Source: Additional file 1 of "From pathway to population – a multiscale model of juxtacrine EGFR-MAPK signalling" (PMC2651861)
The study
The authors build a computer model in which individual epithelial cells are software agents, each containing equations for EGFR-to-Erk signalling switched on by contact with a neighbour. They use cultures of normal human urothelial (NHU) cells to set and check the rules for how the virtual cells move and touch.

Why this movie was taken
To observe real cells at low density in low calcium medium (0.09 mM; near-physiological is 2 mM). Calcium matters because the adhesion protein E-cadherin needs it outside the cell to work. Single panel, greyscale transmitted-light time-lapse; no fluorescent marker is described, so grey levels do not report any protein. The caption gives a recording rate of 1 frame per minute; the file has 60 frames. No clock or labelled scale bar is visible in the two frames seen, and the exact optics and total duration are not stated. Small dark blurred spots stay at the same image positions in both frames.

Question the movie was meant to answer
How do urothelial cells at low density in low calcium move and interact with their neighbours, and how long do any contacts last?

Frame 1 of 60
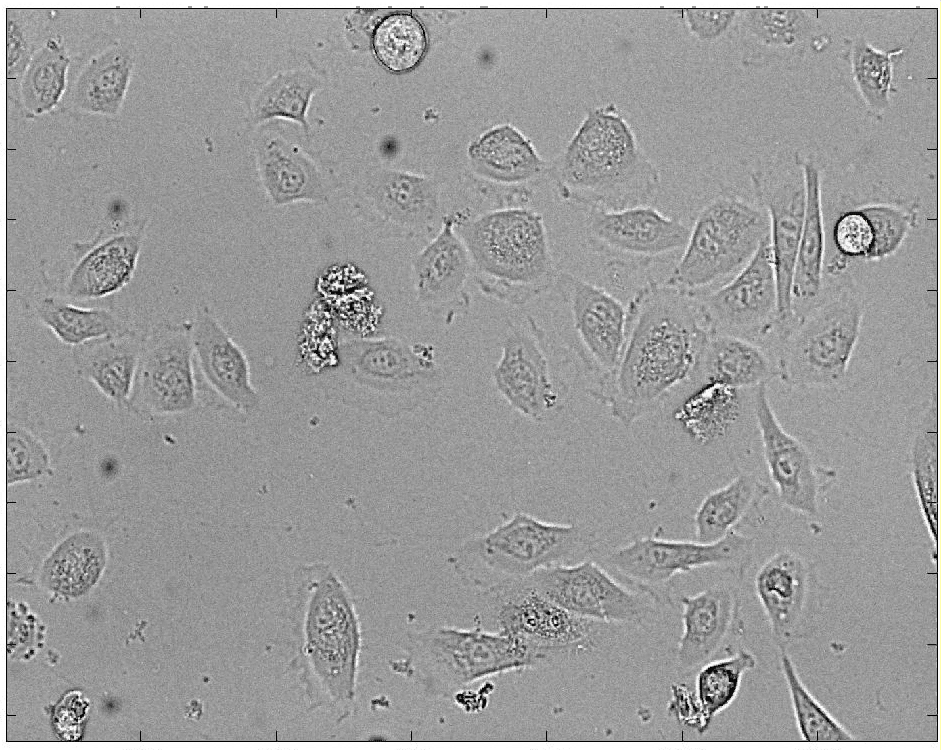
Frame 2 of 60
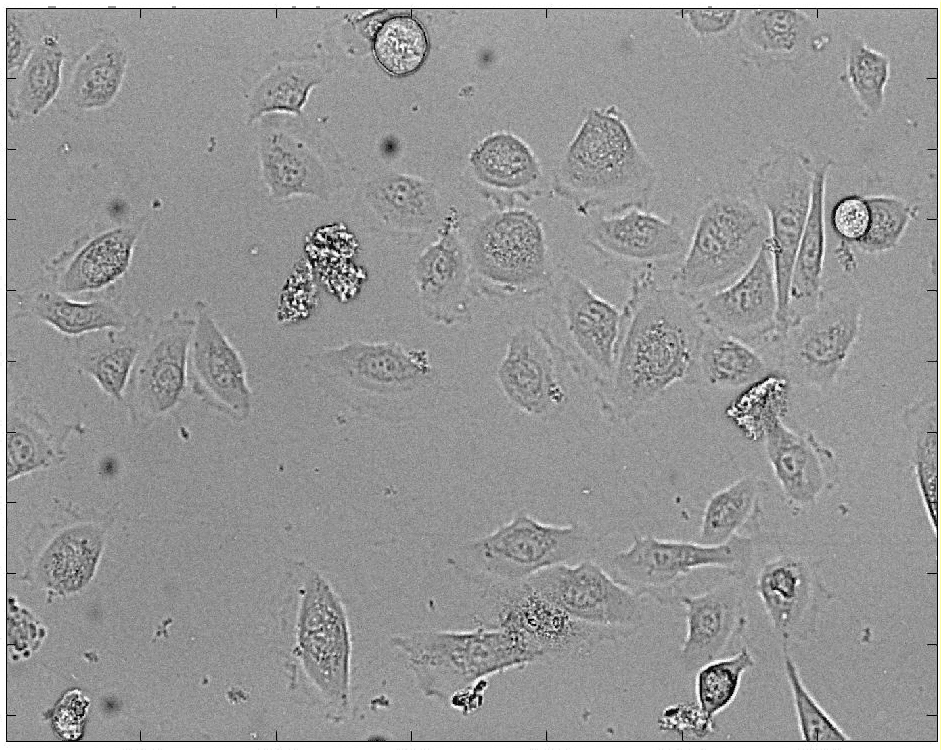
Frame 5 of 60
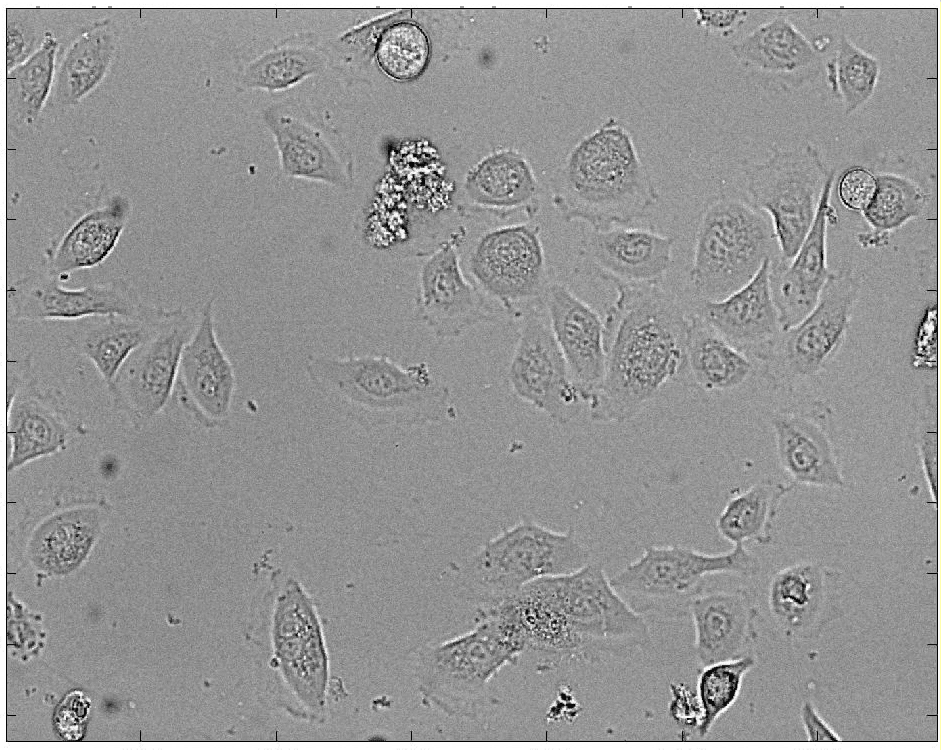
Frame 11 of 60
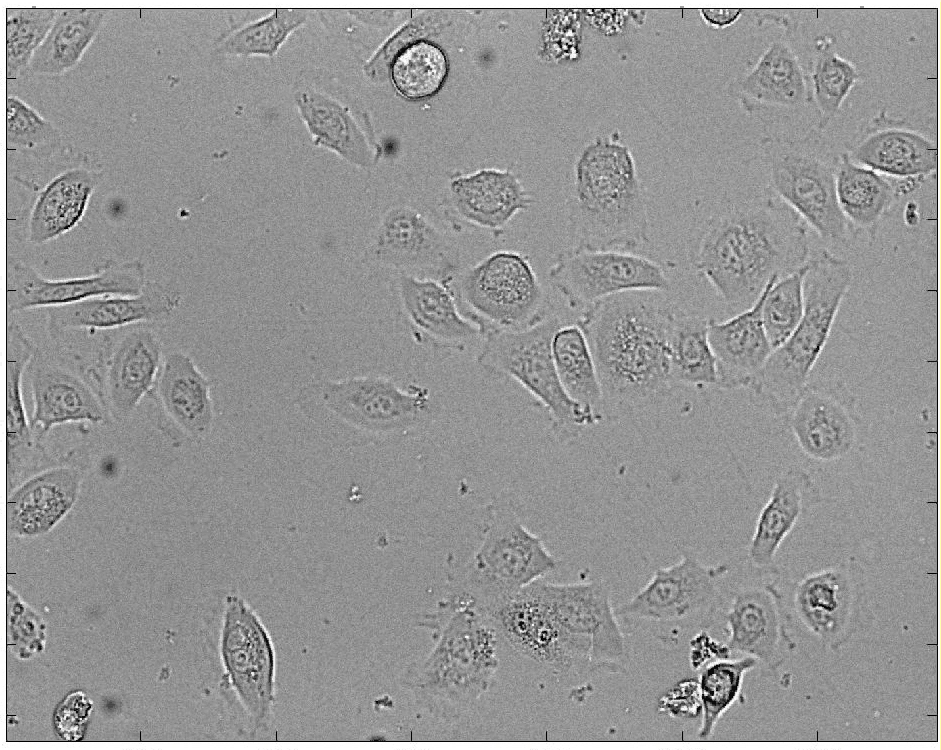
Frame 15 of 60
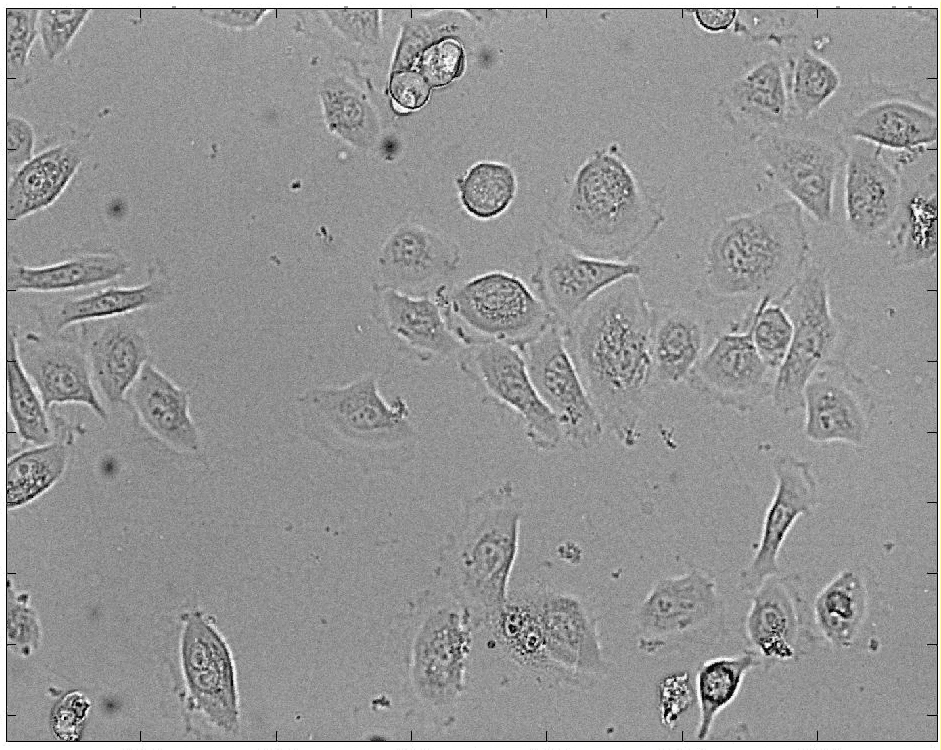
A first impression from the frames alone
A beaded cluster seems to pass between three cells in succession. Frames: a small dark beaded cluster sits on the upper tip of the cell left of the oval cell (frames 1-7), lies between the two as they meet (9-15), stays on the oval cell's left pole after they part (16-24), separates from the oval cell (26-30), and then is found under the edge of a small round spread cell that keeps it to about frame 55. Its path is fairly smooth across these frames, while the nearby rounded mitotic cell stays in place, so stage drift does not explain it. Inference: sticky debris, retraction-fibre remnants or extracellular vesicles may be handed over by contact or picked up from the substrate. If it carries ligand or membrane, one cell could reach the next without a lasting junction, which the contact-based model does not include. Identity is inferred from continuity between sampled frames.

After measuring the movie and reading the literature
Small clump changes carrier between touching cells
In one movie of human bladder-lining cells, a small beaded clump at a cell's edge moved on with a second and then a third cell as they came close and parted, and another clump changed carrier once; what the clumps are, and whether this matters to the cells, is unknown.

In sparse low-calcium culture, urothelial cells crawl, come together and part. The first reader saw a small beaded clump seem to pass through three cells. What cannot be tested should come first: the movie has no label and no depth, so the clump's nature, its place on or under the cell, and any signal are unknown.

The change of carrier itself is real at full frame rate. The clump hangs on the tip of a spindle cell (A), swings into the cleft as A and an oval cell (B) come together, rides on B's left pole, is held between B and a small spread cell (C) at frames 25-30, and stays on C to the end. A second clump starts on one cell, enters a cleft and leaves with the neighbour. That is three changes by two clumps in one movie, chosen by eye. One clump on an isolated-looking cell kept its host, a single comparison that cannot show contact is required.

Measurement supports part of the route. The clump moved like B over frames 16-23 (1 px mismatch; A 25, C 23) and most like C over frames 34-60 (12 px; B 75). It does not support all of it: in frames 1-9 the three cells match equally badly, in 23-34 none matches, and distance to B hardly changes until frame 54. Those stretches rest on the images. Early positions are hand-read because two trackers failed and a third was poor. A dish mark and a rounded cell argue against drift after frame 16.

How the clump changes hands is inferred. At frames 23-25 it moved towards C while both B and C went the other way. A gripping lamella could do this, since beads on a lamellipodium are carried rearwards; so could fibre recoil. Free debris of similar look fills the field, making sticky debris the likeliest identity. Passing particles may have altered the clump at frames 13-16.

C's thin edge lay close to A before the handover, so a relay between cells that never met is not shown.

The source paper uses this movie for contact time and speed; the passages searched and Figures 6 and 8 show no carried debris. Additional file 2 cannot test it. The nearest paper opened reports Mueller glia passing dying cells to neighbours. What is left is a modest new setting for a known kind of behaviour.

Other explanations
1. Cell-derived vesicles or migrasomes acquired by neighbours (about 0.15). For: beaded chain at a tip with a stalk. Against: present from frame 1, resembles free debris, carried rather than left behind; no marker.
2. Loose particle on the dish nudged along as cells crawl past (about 0.07). For: over f23-34 the clump matches no cell. Against: about 245 px net travel, and long spans matched to one host.
3. Different clumps or exchanged beads mistaken for one (about 0.05). Frames 10-16 are weakest, with turning and extra particles; the path has no gap.
4. Stage drift or free drifting (about 0.01). Against; free debris moves in other directions. Not separately controlled for f1-16.
5. Ligand carriage is not tested by anything in the movie.

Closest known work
Nearest, opened: PMC10820749 (passages): zebrafish Mueller glia wrestle for apoptotic cargo, split it and pass it laterally to neighbours. Same: non-professional phagocytes passing cargo. Differs: in vivo, identified dying cells, phagocytic cups. Left as new: two unlabelled clumps changing carrier among crawling cultured epithelial cells, one of them twice.
PMC5299216 (opened, passages): beads carried rearwards on a fibroblast lamellipodium; a possible mechanism, one cell, no handover.
PMC2964323 (opened, passages): same NHU system, contacts and ERK; no carried particles in those passages.
PMC6746390 (abstract only): conidia shuttled from neutrophils to macrophages.
PMC11473597 and PMC9817827 (abstracts only): migrasomes taken up by other cells.
About 9 searches found no serial debris handover in cultured epithelium; title and abstract searches could easily miss it.

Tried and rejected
Stage drift (a check for f36-60, a check for f17-43). Drift in the medium. Mistaken identity across skipped frames. Two automatic cluster tracks latched onto a cell tip or another cell's spot and were dropped. Bead gain or loss was inconclusive. Additional file 2 could not test it.

